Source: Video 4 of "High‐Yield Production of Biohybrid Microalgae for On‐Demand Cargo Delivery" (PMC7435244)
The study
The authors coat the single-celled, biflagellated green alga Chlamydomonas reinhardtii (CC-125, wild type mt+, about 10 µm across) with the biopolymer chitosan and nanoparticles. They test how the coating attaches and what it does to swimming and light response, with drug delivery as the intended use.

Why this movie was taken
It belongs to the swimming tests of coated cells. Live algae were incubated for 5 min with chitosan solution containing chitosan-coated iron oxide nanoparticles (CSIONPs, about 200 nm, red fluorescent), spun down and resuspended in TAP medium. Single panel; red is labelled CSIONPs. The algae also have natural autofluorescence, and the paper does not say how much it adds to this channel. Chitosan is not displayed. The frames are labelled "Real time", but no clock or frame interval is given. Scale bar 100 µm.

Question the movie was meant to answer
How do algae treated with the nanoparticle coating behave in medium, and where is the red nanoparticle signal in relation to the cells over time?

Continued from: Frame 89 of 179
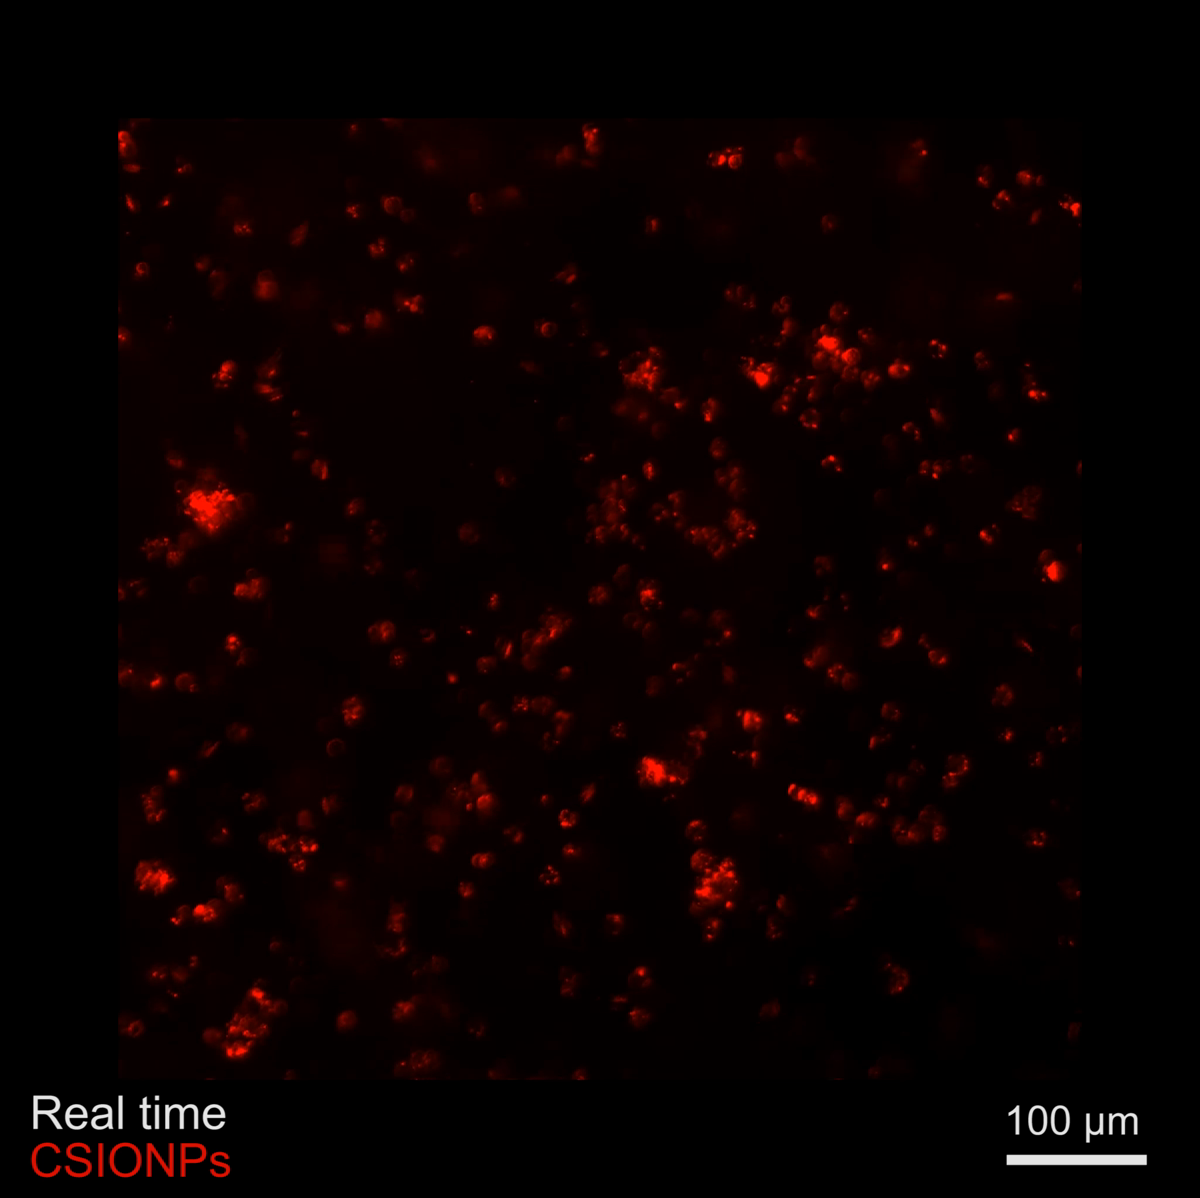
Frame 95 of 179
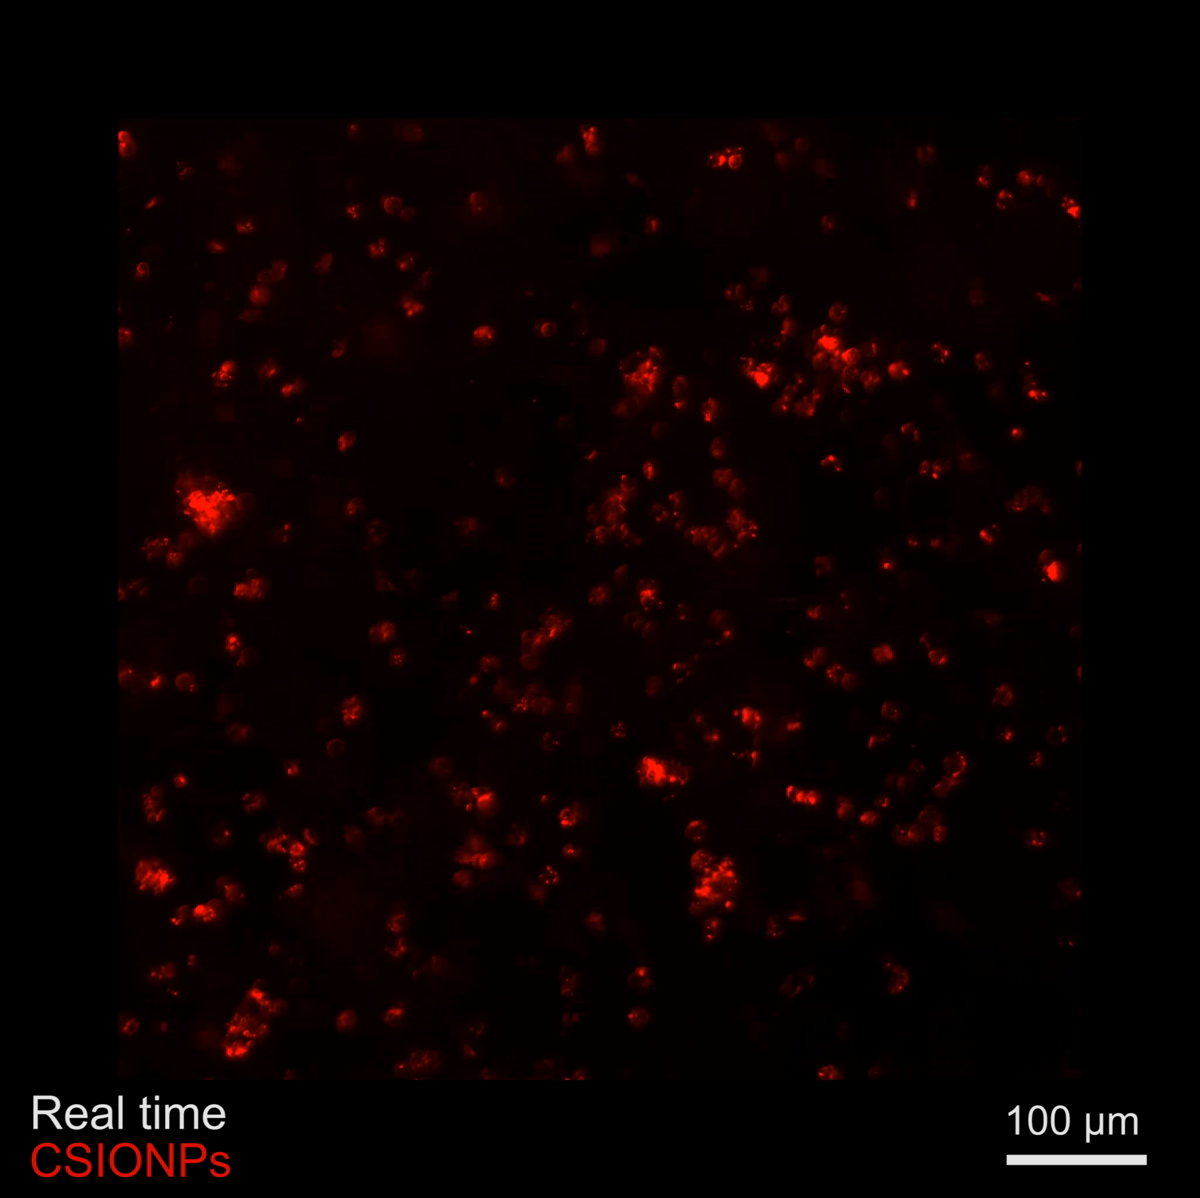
The treated algae keep swimming, and their paths now bring several cells together. One elongated, blurred cell closes roughly 20 µm on a stationary spotted neighbour until the two can no longer be told apart. A diffuse cell also moves in beside a stationary cell, sharpening as it enters focus and forming a brighter composite. Both could be the first step in chitosan bridging, but cells passing at different depths would look the same, so adhesion remains a guess until they stay together.

Another spotted cell advances about 28 µm in even steps through open medium, with its signal moving as a unit and no visible trail. That steadiness fits continued flagellar beating and firmly held particles. A cell in the central group blurs as it shifts, probably swimming out of focus.

Not all signal is clearly cell-borne. One isolated point with no visible cell around it stays fixed and may be a particle clump stuck to the glass. A second bright point, fixed between cells until just before this interval, is carried on to about 15 µm from its old place as an out-of-focus cell passes, then disappears. The swimmer's flow or wall may have dislodged or picked up a free particle clump. The large clusters remain in place.

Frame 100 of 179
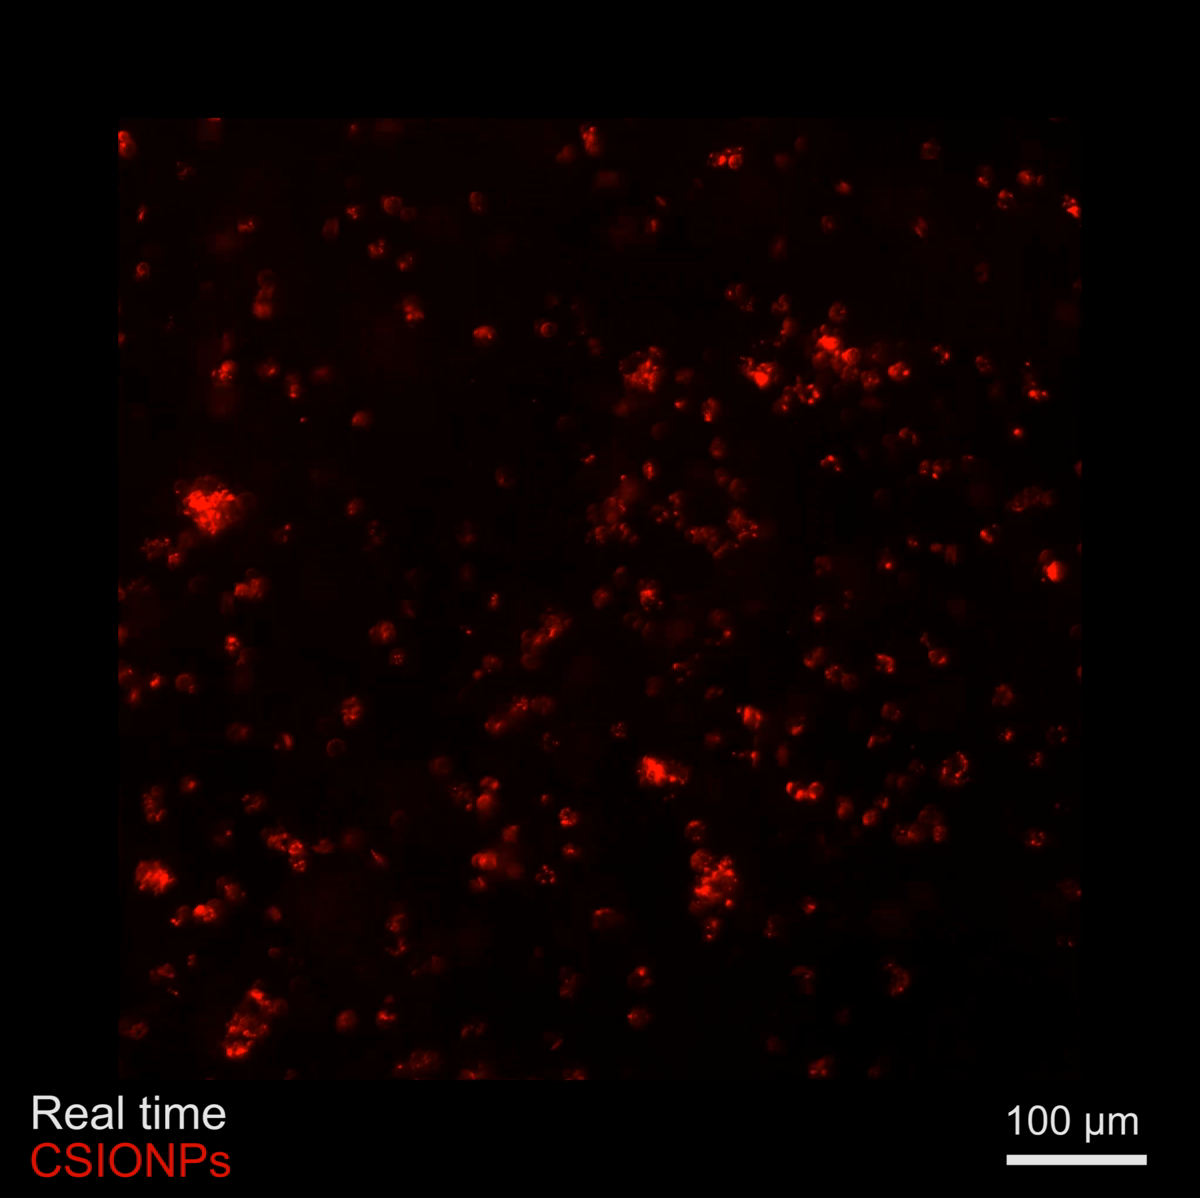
The algae continue to swim independently, and close encounters do not necessarily merge them. A bright composite among small groups resolves into two bodies about one cell diameter apart. They may have overlapped in depth, or they may still be joined and turning, so overlap alone is poor evidence of chitosan bridging. Another cell edges about 13 µm clear of a spotted cluster, and nearby two faint cells appear to pass on crossing paths, one ending as a narrow streak.

A spotted cell and a more isolated cell each advance about 20 µm progressively in different directions, with no detached signal visible behind them. The former row of spots in one small group rounds up almost in place, again fitting rotation by unbalanced thrust.

One stationary cell shows only a faint crescent without bright spots. This could be its cup-shaped chloroplast or a thin coating. Particle loading may vary among cells, but a cell whose patch faces away or lies out of focus would look the same. The isolated point and large clusters remain fixed.

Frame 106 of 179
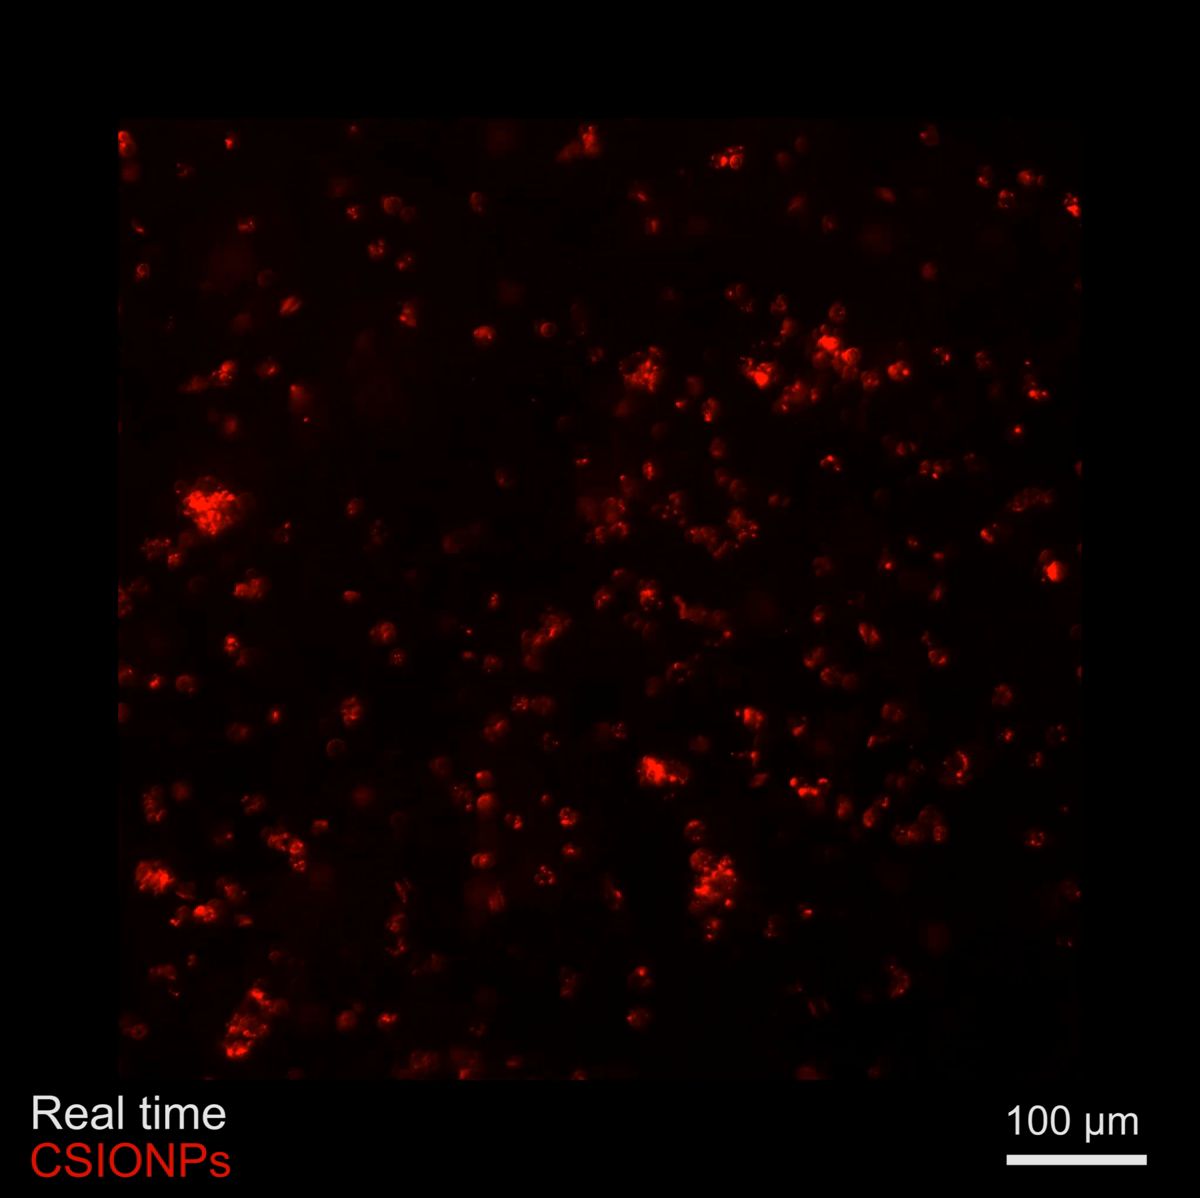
Treated algae keep swimming, and another apparent pair comes apart. A cell overlapping a stationary neighbour moves progressively about 25 µm away, ending as paired streaks, while the neighbour stays behind as a discrete body. Either the two lay at different depths or flagellar thrust overcame a weak chitosan bridge.

Other cells cover roughly 20-25 µm in divergent directions. Their bright features travel with them and leave no visible trail, so the CSIONPs probably withstand the drag and shear of swimming over this short interval.

Pinning to the spot is also reversible. The isolated patchy cell that had been turning in place since frame 62 now moves off, shifting about 14 µm while another swimmer crosses beside or over it. Its attachment, probably a weak hold on the glass, seems to have given way, perhaps helped by the passing cell.

A smooth, blurred cell drifts about 10 µm and resolves into a spotted one, and a diffuse glow near the central groups sharpens into a curved streak, so focus and rotation can hide particle patches. The small group of bright bars opens into an arc almost in place, again suggesting torque without net thrust, while the large clusters remain fixed.

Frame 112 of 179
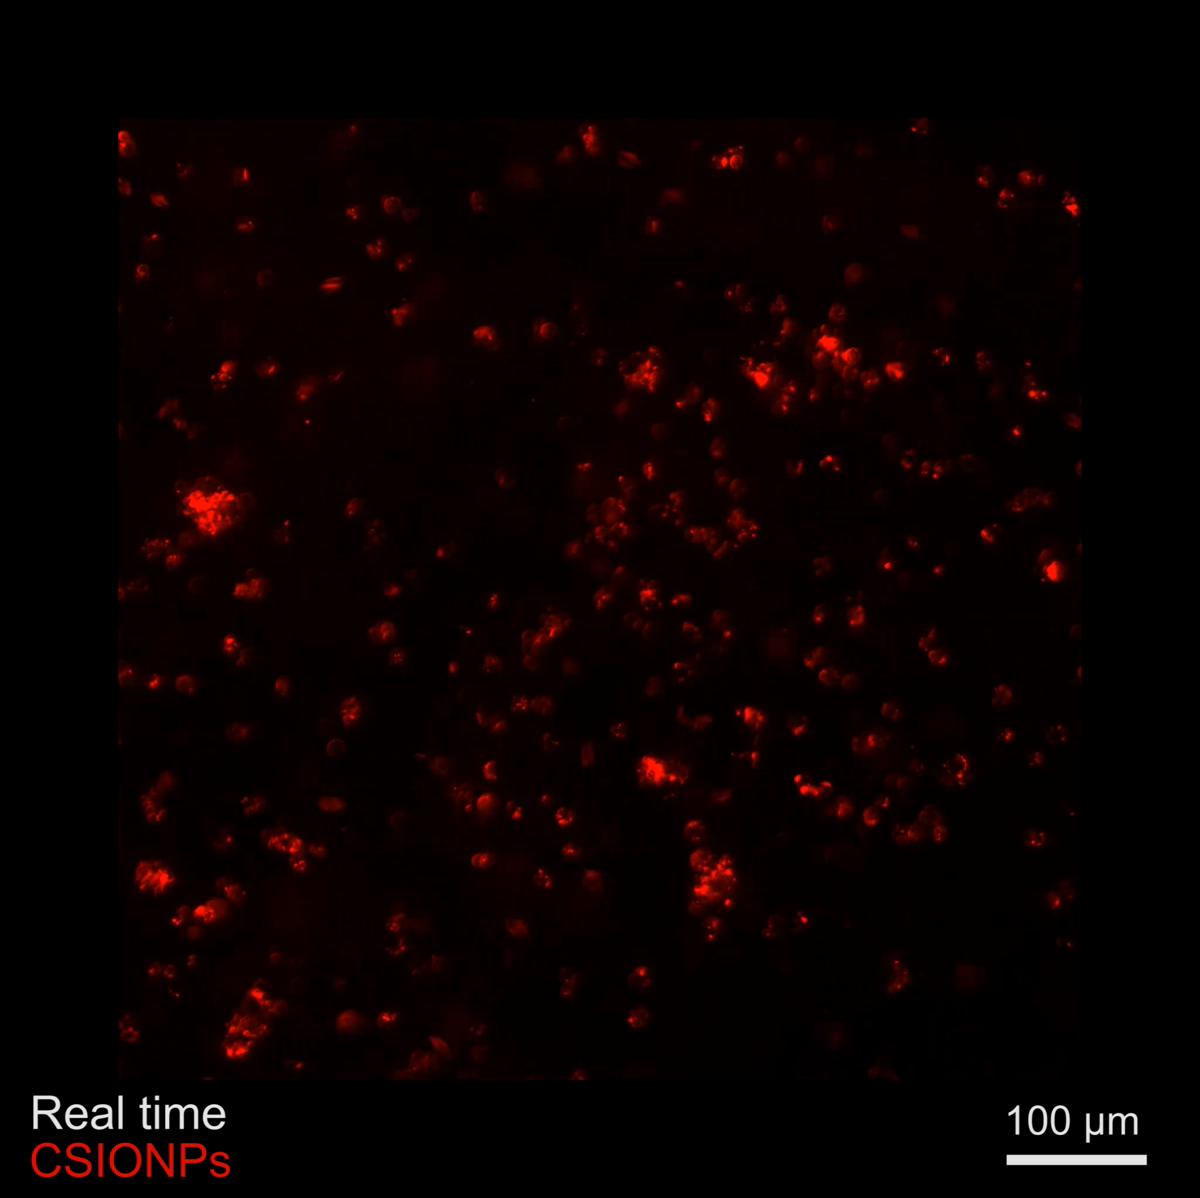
Treated algae steer as well as swim. One cell lying against a spotted stationary neighbour slips off it, then bends through a curved path of roughly 25 µm while the neighbour stays put. In other work, *Chlamydomonas* turns when its two flagella beat unequally. That could explain the curve, though contact or unbalanced particle drag might also deflect it.

Elsewhere, a cell advances about 35 µm and ends as paired streaks along its path, and one beside a fixed bright cluster moves about 28 µm away, dimming as it goes. Two others, once streaked, become smooth bodies over 20-25 µm. Rotation or a focus change probably hides their spots, since no shed signal appears behind them, but slight particle loss cannot be excluded.

One stationary single cell keeps much the same arrangement of spots throughout. It neither travels nor visibly spins, so it is probably stuck to the glass or has inactive flagella. The large clusters and the isolated point stay fixed.

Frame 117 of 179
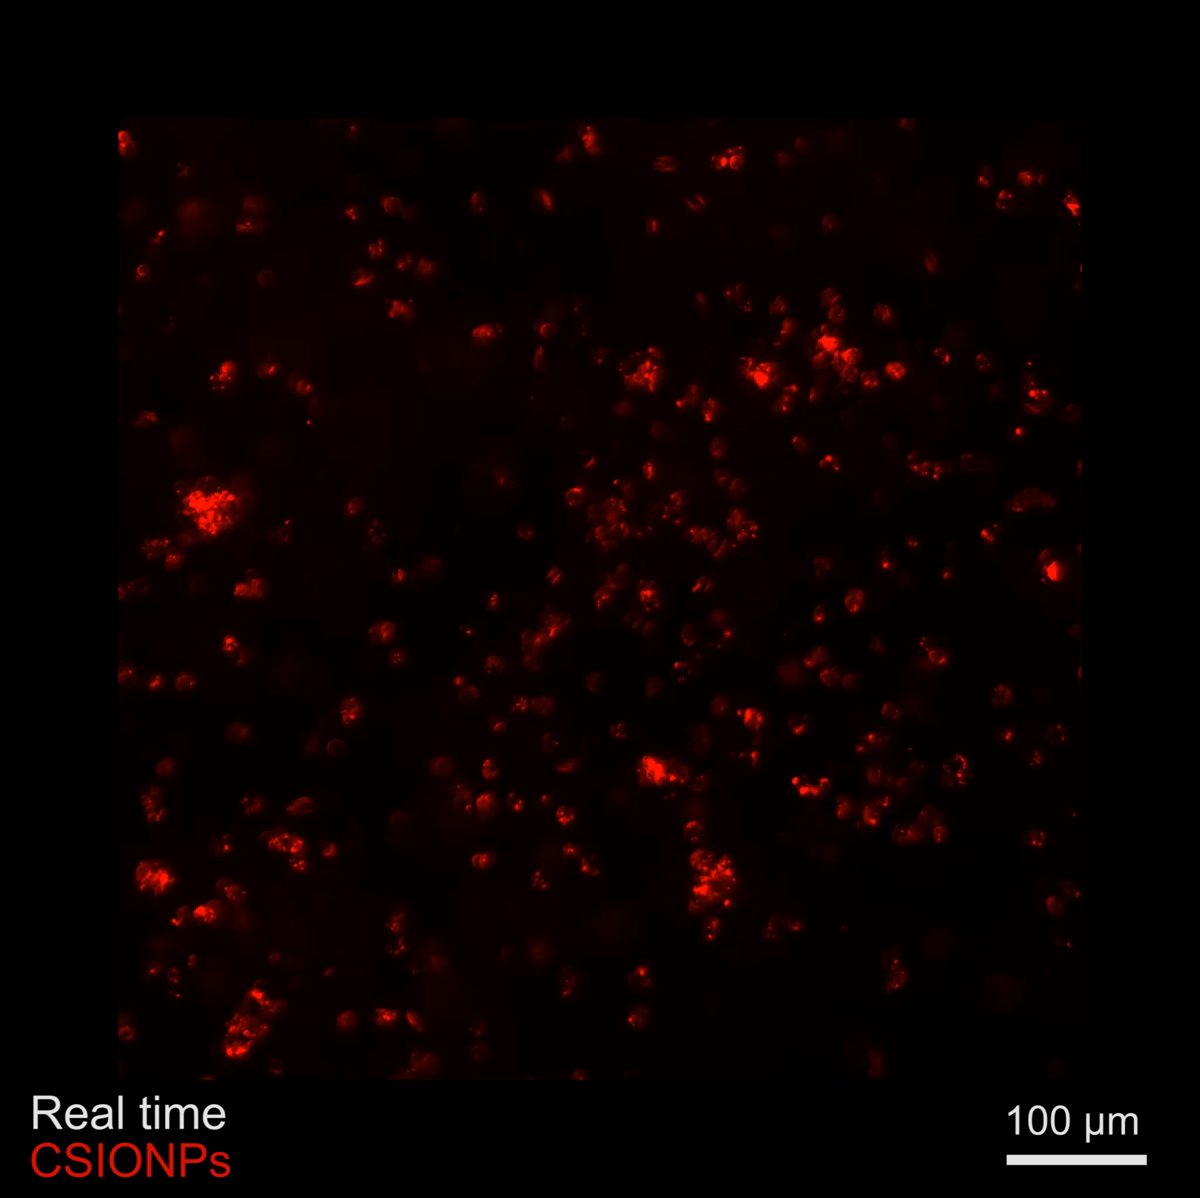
Treated algae can change heading away from any visible neighbour, so the curved paths are not all deflections caused by contact. One cell moves about 16 µm through open medium, bending from one direction to nearly perpendicular, while its blurred body swings round to lie along the new path. Unequal beating of the two flagella probably steers it, although one-sided particle drag or a segment of the helical path known from uncoated *Chlamydomonas* could look similar.

Another cell leaves a neighbour and travels about 17 µm, its bright features drawing out into paired streaks with no detached trail. A third covers about 24 µm while fading to a diffuse glow, probably swimming out of focus rather than losing particles. Conversely, a smooth body moves about 9 µm toward a stationary cell and resolves into one with spots, again showing that focus or rotation can hide the load. The large clusters remain fixed, and the bright-barred group now barely turns, so its earlier torque may be intermittent.

